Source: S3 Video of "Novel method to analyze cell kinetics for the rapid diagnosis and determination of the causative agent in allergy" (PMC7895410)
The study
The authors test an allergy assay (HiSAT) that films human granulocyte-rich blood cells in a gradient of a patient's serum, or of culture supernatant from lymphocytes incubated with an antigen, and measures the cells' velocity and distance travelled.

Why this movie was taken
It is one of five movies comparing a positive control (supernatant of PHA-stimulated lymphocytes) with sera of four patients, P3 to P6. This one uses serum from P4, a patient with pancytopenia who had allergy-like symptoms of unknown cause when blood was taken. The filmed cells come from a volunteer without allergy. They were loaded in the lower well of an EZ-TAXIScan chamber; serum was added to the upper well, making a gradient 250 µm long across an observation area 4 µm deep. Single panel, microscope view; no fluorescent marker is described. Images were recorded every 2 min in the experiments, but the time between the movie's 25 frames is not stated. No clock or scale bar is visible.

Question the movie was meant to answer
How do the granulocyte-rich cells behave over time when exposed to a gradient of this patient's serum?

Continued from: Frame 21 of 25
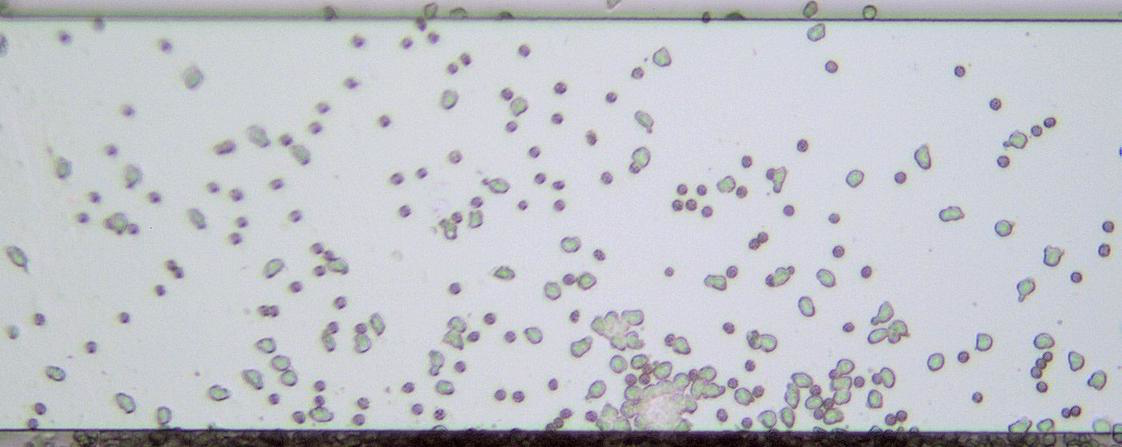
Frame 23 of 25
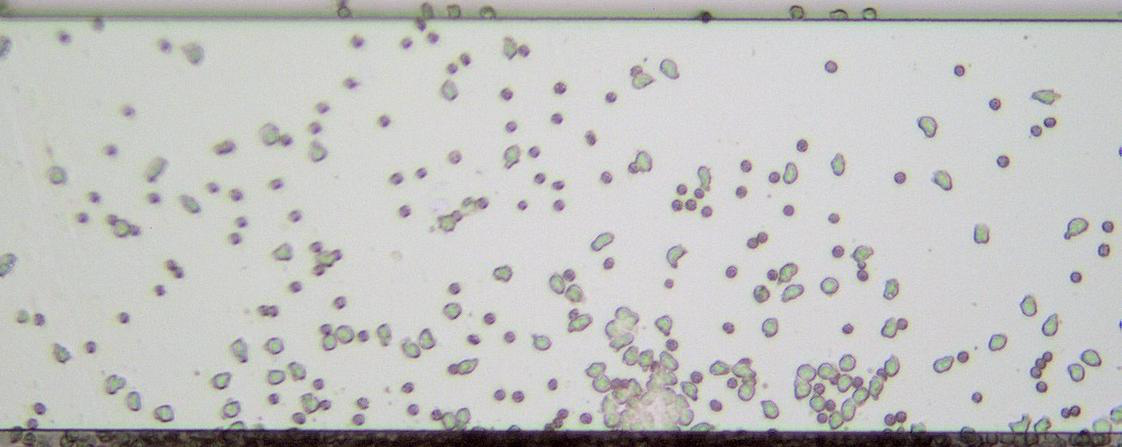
The granulocytes' clusters are exchanging members. The smaller pale-cored cluster opened into recognisable cells, several moving apart, then a few lay together again around a smaller pale centre. The large cluster kept its core but lost much of one flank, whose cells became separate. Adhesion is probably being made and broken continually. The gathering around the red cells, by contrast, held as a loose ring of roughly ten or more granulocytes, and a local attractant or repeated collisions could retain them.

Climbing resumes where contacts break: the three touching granulocytes separated into a file, and the foremost gained about 34 µm over two frames (taking the terrace as 250 µm). Another granulocyte reached the serum edge, and two more on the upper terrace gained roughly 25 to 35 µm. Typical steps on the serum-side half are only about 6 µm, however, so these are exceptions: not every cell is desensitised, but most are slow. One near the edge slipped back about 7 µm, and another stayed beside the same red cell.

The dark, mottled cell went on climbing, by about 28 µm over two frames, and lies clear of any red cell, so its dark interior travels with it.

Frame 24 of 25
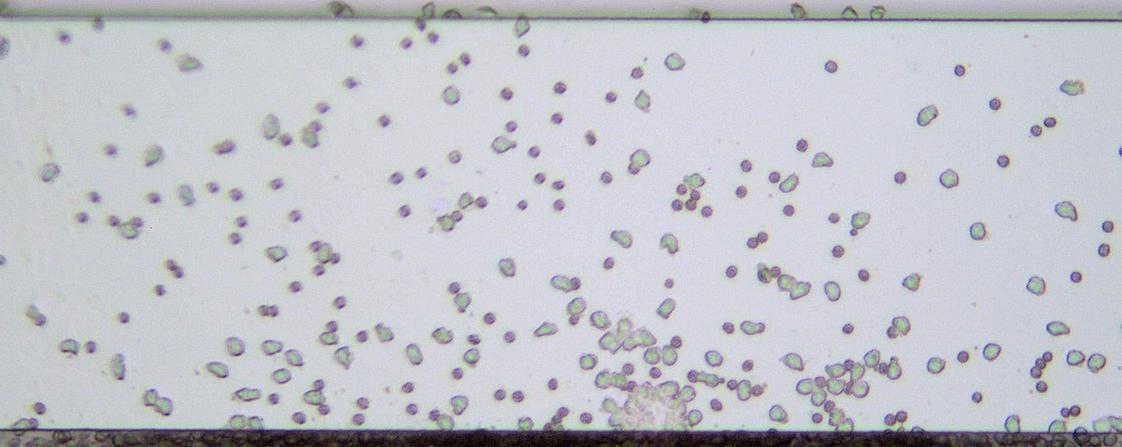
The granulocytes are now climbing unevenly, with contacts holding some back while others break free. One leaves its red cell behind and gains about 20 µm toward the serum (taking the terrace as 250 µm), apparently towing a small round body at its rear. This body probably sticks to the uropod; whether it is a platelet or a small red cell is unclear. Another leaves its red cell and reaches the serum edge, but several upper-terrace cells gain 7 µm or less, one moves mainly sideways, and one appears to drop about 11 to 13 µm back. Traction persists even where guidance falters.

The loose ring has tightened, with granulocytes wedged between red cells, while one cell lies apart beside it. The large cluster keeps its pale core, but the cells linking it to the smaller cluster have loosened. This again fits reversible adhesion.

The dark, mottled cell gained another 12 µm and now touches a red cell below mid-terrace. It has climbed about 80 µm since frame 18, at 12 to 16 µm per frame, about twice the typical pace around it. It keeps its mottling throughout, so it could be a granulocyte that has engulfed a red cell or debris, or another motile cell type such as an eosinophil or monocyte.

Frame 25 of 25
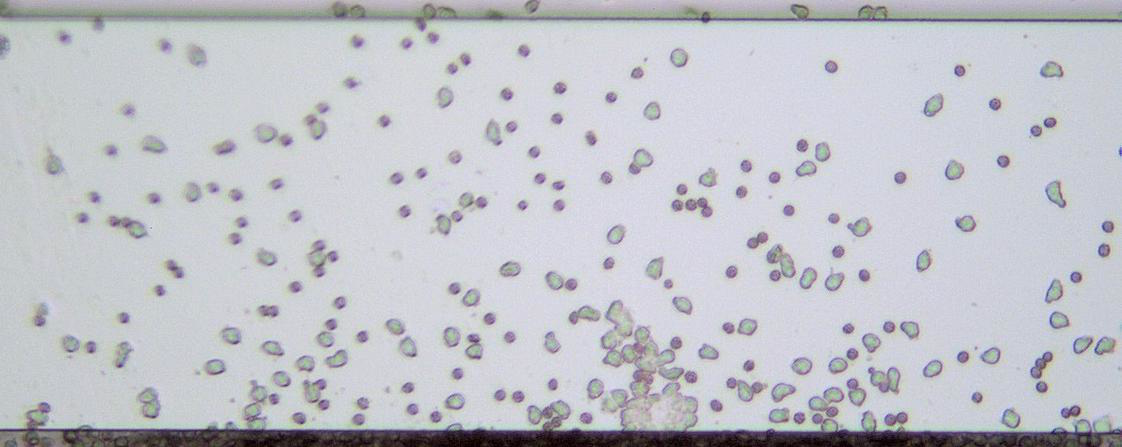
The granulocytes end the movie still motile but only weakly advancing near the serum. Most on the upper terrace gain about 10 µm or less (taking the terrace as 250 µm), typically about 6 µm; one slips back slightly, and another gains roughly 11 µm on a slant. A cell that straddled the edge has moved onto the serum side, but no clear newcomer replaces it. A shallower cue, partial desensitisation or attachment to red cells could explain this, since several granulocytes sit against the same red cells as several frames ago.

Contacts keep turning over. The large and smaller clusters have rejoined into a column extending from the well, while the ring around red cells has opened. Such opposite changes fit reversible adhesion better than a uniform, serum-wide clumping effect.

The dark, mottled cell is an exception to the slowing: it climbed about 14 µm more, past the red cell it had touched, and is now over 90 µm above its frame 18 position. Its dark interior goes with it, so it belongs to the cell; whether it is engulfed material remains unproven.

Overall, the movie supports attraction toward P4's serum with later local gathering, but cannot establish an allergic cause.

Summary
Granulocytes, probably mostly neutrophils, crawled out of the loading well up a gradient of P4's serum. From other work, such cells sense attractants through G-protein-coupled receptors, assemble actin at the front and contract myosin at the rear. Trailing uropods pointing toward the well fit this. Small round cells, probably red cells, hardly moved unless a granulocyte pushed them, which rules out bulk flow as the main driver.

The first wave was on the terrace by frame 4. About eleven cells had passed mid-terrace by frame 9, two leaders reached the serum edge by frame 11, gaining roughly 20 to 35 µm per frame, five had arrived by frame 14, about eight by frame 18 and about eleven by frame 24. From frame 13 the typical step on the serum-side half fell, from roughly 14 to 28 µm in frames 7 to 12 to about 10 µm and finally 6 µm, and the number there levelled off at about twenty. Clumps formed near the well from about frame 8. Some had pale centres, one persisting from frame 16 to the end while exchanging members.

The interval is unstated. At 2 min the movie spans 48 min and the leaders made about 10 to 17 µm/min. The caption says P3's cells kept migrating for up to 4 h; if 25 frames spanned that, each interval would be 10 min and speeds five times lower.

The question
The granulocytes advanced persistently toward P4's serum, then slowed while many gathered near the well. The movie answers the descriptive question clearly for its duration: emergence and directed crawling in frames 4 to 12, then slower, uneven climbing with clustering. The later change on the serum-side half is mainly in pace, as steps toward the serum still outnumbered backward ones by about three to one.

It only partly shows that the serum attracts them. The leaders' persistence favours chemotaxis, but dispersal from a crowded well adds the same bias. No matched serum-free or uniform-serum control is among the movies compared; in the paper's antigen-free supernatant movie (S6), granulocyte-like cells also left the well and climbed. P4's response is modest: about twenty cells lay past mid-terrace at the end, as with P6 and fewer than with P5 (nearly forty), against over two hundred with the PHA control or P3, though loading may differ. The attractant and any allergic cause cannot be determined.

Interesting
1. Pale-centred clusters formed near the well and turned over (frames 11 to 25). They could be neutrophil swarms driven by LTB4 or cell death, or reversible adhesion under crowding. Clusters also form with PHA, P3 and P5, so they are not special to P4's serum. I am confident they formed, but unsure why. LTB4-receptor or Mac-1 blockade, a death dye and lower loading density would test this.

2. Climbing slowed from about frame 13, and P5 and P6 serum movies show a similar fall. The gradient may flatten, receptors may desensitise, or slower cell types may arrive later. Red-cell contact may add to it: in frames 21 to 25, granulocytes touching red cells stepped about 5 µm against 8 µm for free ones. Confidence in the slowing is high, in the cause low. A fluorescent gradient tracer, renewed serum, red-cell depletion and eosinophil or neutrophil labels would separate these.

3. One compact cell with a dark, mottled interior climbed over 90 µm, almost straight, in frames 18 to 25, about twice as fast as its neighbours. It could have engulfed a red cell or debris, or be an eosinophil or monocyte; I am confident of its path but not its identity. Labelled red cells, cell-type markers and Fc-receptor blockade would test it.

